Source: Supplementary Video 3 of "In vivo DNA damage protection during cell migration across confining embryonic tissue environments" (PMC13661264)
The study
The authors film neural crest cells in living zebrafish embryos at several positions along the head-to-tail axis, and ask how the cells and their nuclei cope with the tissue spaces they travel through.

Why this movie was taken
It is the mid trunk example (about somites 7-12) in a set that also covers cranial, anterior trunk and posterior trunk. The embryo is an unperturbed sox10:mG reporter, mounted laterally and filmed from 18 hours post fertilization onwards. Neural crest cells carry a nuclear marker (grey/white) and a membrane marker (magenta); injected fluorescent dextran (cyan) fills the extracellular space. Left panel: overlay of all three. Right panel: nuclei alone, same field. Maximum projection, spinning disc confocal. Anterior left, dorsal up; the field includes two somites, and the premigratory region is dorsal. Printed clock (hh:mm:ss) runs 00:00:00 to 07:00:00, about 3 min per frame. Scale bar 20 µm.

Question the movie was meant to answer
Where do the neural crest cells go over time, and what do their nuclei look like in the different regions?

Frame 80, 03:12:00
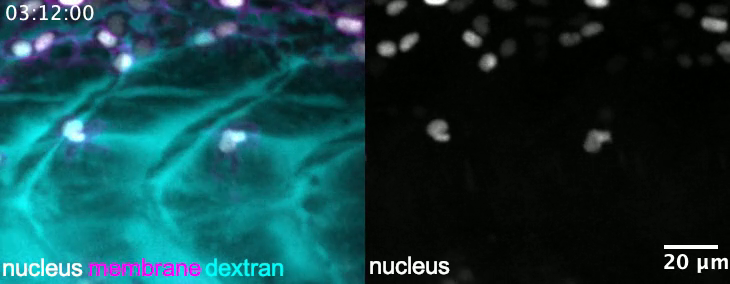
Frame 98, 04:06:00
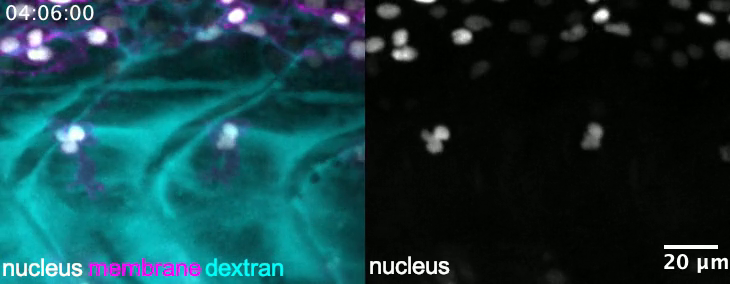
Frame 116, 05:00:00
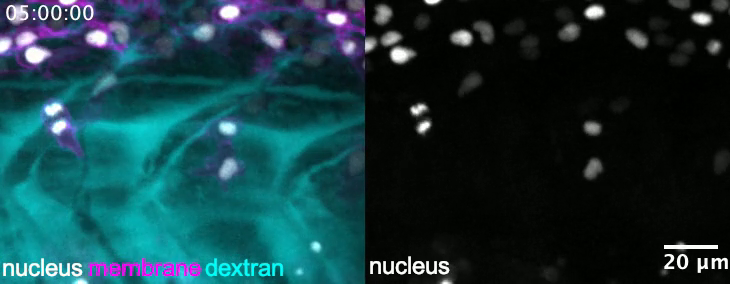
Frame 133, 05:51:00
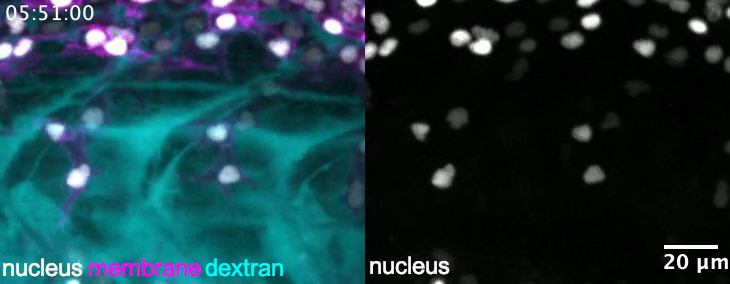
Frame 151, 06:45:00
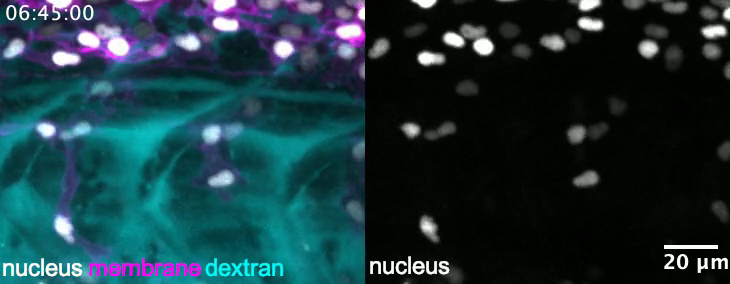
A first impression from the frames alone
Both leaders divide without withdrawing their ventral process, and the ventral daughter takes it over. Frames: the posterior cell has a metaphase plate at 04:36 while a membrane process still points ventrally. The anterior cell holds condensed chromosomes (04:48) and separated sets (05:00) at the dorsal end of a cell body that still runs into a tapered ventral process, with bright membrane at its base at 04:48. By 05:12 the ventral anterior daughter lies at the base of that process. Known: most cells round up for mitosis, though some migrating cells keep protrusions. Inference: the retained process could work as polarity memory, so that the front daughter starts as leader with an existing protrusion and footing.

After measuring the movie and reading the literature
Leading crest cells divide without fully rounding up
Two of two leading neural crest cells in one zebrafish embryo kept part of their forward arm while dividing, and the front daughter took it over, which is an already described way for these cells to divide.

What cannot be tested here comes first. Whether the retained process instructs the ventral daughter to lead needs cutting it at metaphase; whether it truly belongs to the dividing cell needs 3D data. A numerical comparison with dorsal divisions was tried and failed, because neighbouring membranes touch.

Trunk neural crest cells migrate in chains headed by a leader. In this movie two leaders, one per somite, divide within half an hour of each other at the same dorsoventral level. In 2 of 2, a ventral process is present in every frame through mitosis, and in 2 of 2 the ventral daughter ends up holding it. In the posterior cell the chromosome plate sits above a process of 10.7-11.5 µm and by 04:39 the lower chromosome set lies inside it. In the anterior cell the process is 13-15 µm from condensed chromosomes to plate, and the ventral nucleus later travels down it. Drift is too small to matter.

The title overstates this. In 2 of 2 the process shortens: 18.9 to 10.7 µm in the posterior cell, and to a minimum of 7.0 µm in the anterior cell, back to 12.6 µm by 05:09. A second measure from the chromatin centre gives milder shortening up to the plate, 20.7 to 15.9 and 22.4 to 18.9 µm. Partial retraction and re-extension is the accurate description.

No other movie gives a clean repeat (0 of 4). One migratory cell in the spt mutant seems to round up in the last frame, which goes against generality. Dorsal cells here look round, by eye only.

In the text searched, the source paper treats division as a leakage control and a tracking rule; its main and extended figures were not available to me. The literature already covers the finding. PMC7619237 reports that protrusive trunk crest leaders divide isomorphically, measures front retraction, and links low retraction to unequal daughters. PMC9214262 reports a rear-placed mitotic plane and a larger distal daughter that keeps leader identity.

One leftover: in the posterior leader the plate lies along the process, yet the chromosomes separate along that line three minutes later, implying a late spindle turn. It occurs in 1 of 5 divisions measured, and the other leader shows none. I would not build on it without faster 3D imaging.

Verdict: real in these two cells, overstated in its title, and already described for this cell type.

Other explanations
1) Process belongs to a neighbour (about 4%). For: projection only, with a faint follower dorsally. Against: continuous with the dividing cell, no other nucleus ventral to it, daughter nucleus moves into it. The needed 3D data are not available.
2) Full retraction and regrowth between frames (about 4%). Against: minimum seen 7.0 µm in the anterior cell; posterior process is present in every frame up to anaphase and then holds the lower chromosomes. Sub-minute data not available.
3) Ordinary rounding with retraction fibres (about 2%). For: both processes shorten. Against: the remnant is several µm wide and tapered.
4) Drift or repeated frames: excluded.

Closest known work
Nearest: PMC7619237 (opened). Sox10 H2B-mCherry / GLYPI-EGFP zebrafish; 'protrusive trunk neural crest (tNC) leader cells adopted isomorphic divisions'; percentage front retraction and daughter size ratio for n = 17 tNC; only isomorphic tNC divisions gave asymmetric daughters. Same: cell type, retained shape, graded front retraction. Differs: determinant partitioning (VEGFR-2, Rab4) was shown in endothelial cells; I saw no crest process-cutting experiment in the passages read.
PMC9214262 (opened): Sox10:mG trunk leaders; mitotic plane at cell rear, distal daughter about 30% larger in area (n = 25 leaders), keeps leader identity, moves faster 20 min after division. Same: inheritance of leadership by the distal daughter.
Abstracts only: PMC9129880, PMC4893160, PMC4610218.
Left as new: nothing in the main observation; only an untested causal idea and a one-cell spindle turn.

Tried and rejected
Noise-scaled threshold for process length: cut off visible membrane, replaced by fixed 26. Ray-based roundness of dorsal metaphase cells: did not discriminate, neighbours touch, so no numerical claim on dorsal rounding. Daughter area ratio: not attempted, membranes not separable in projection. Ablation movie for repeats: nuclei only. A check failed on a missing module.

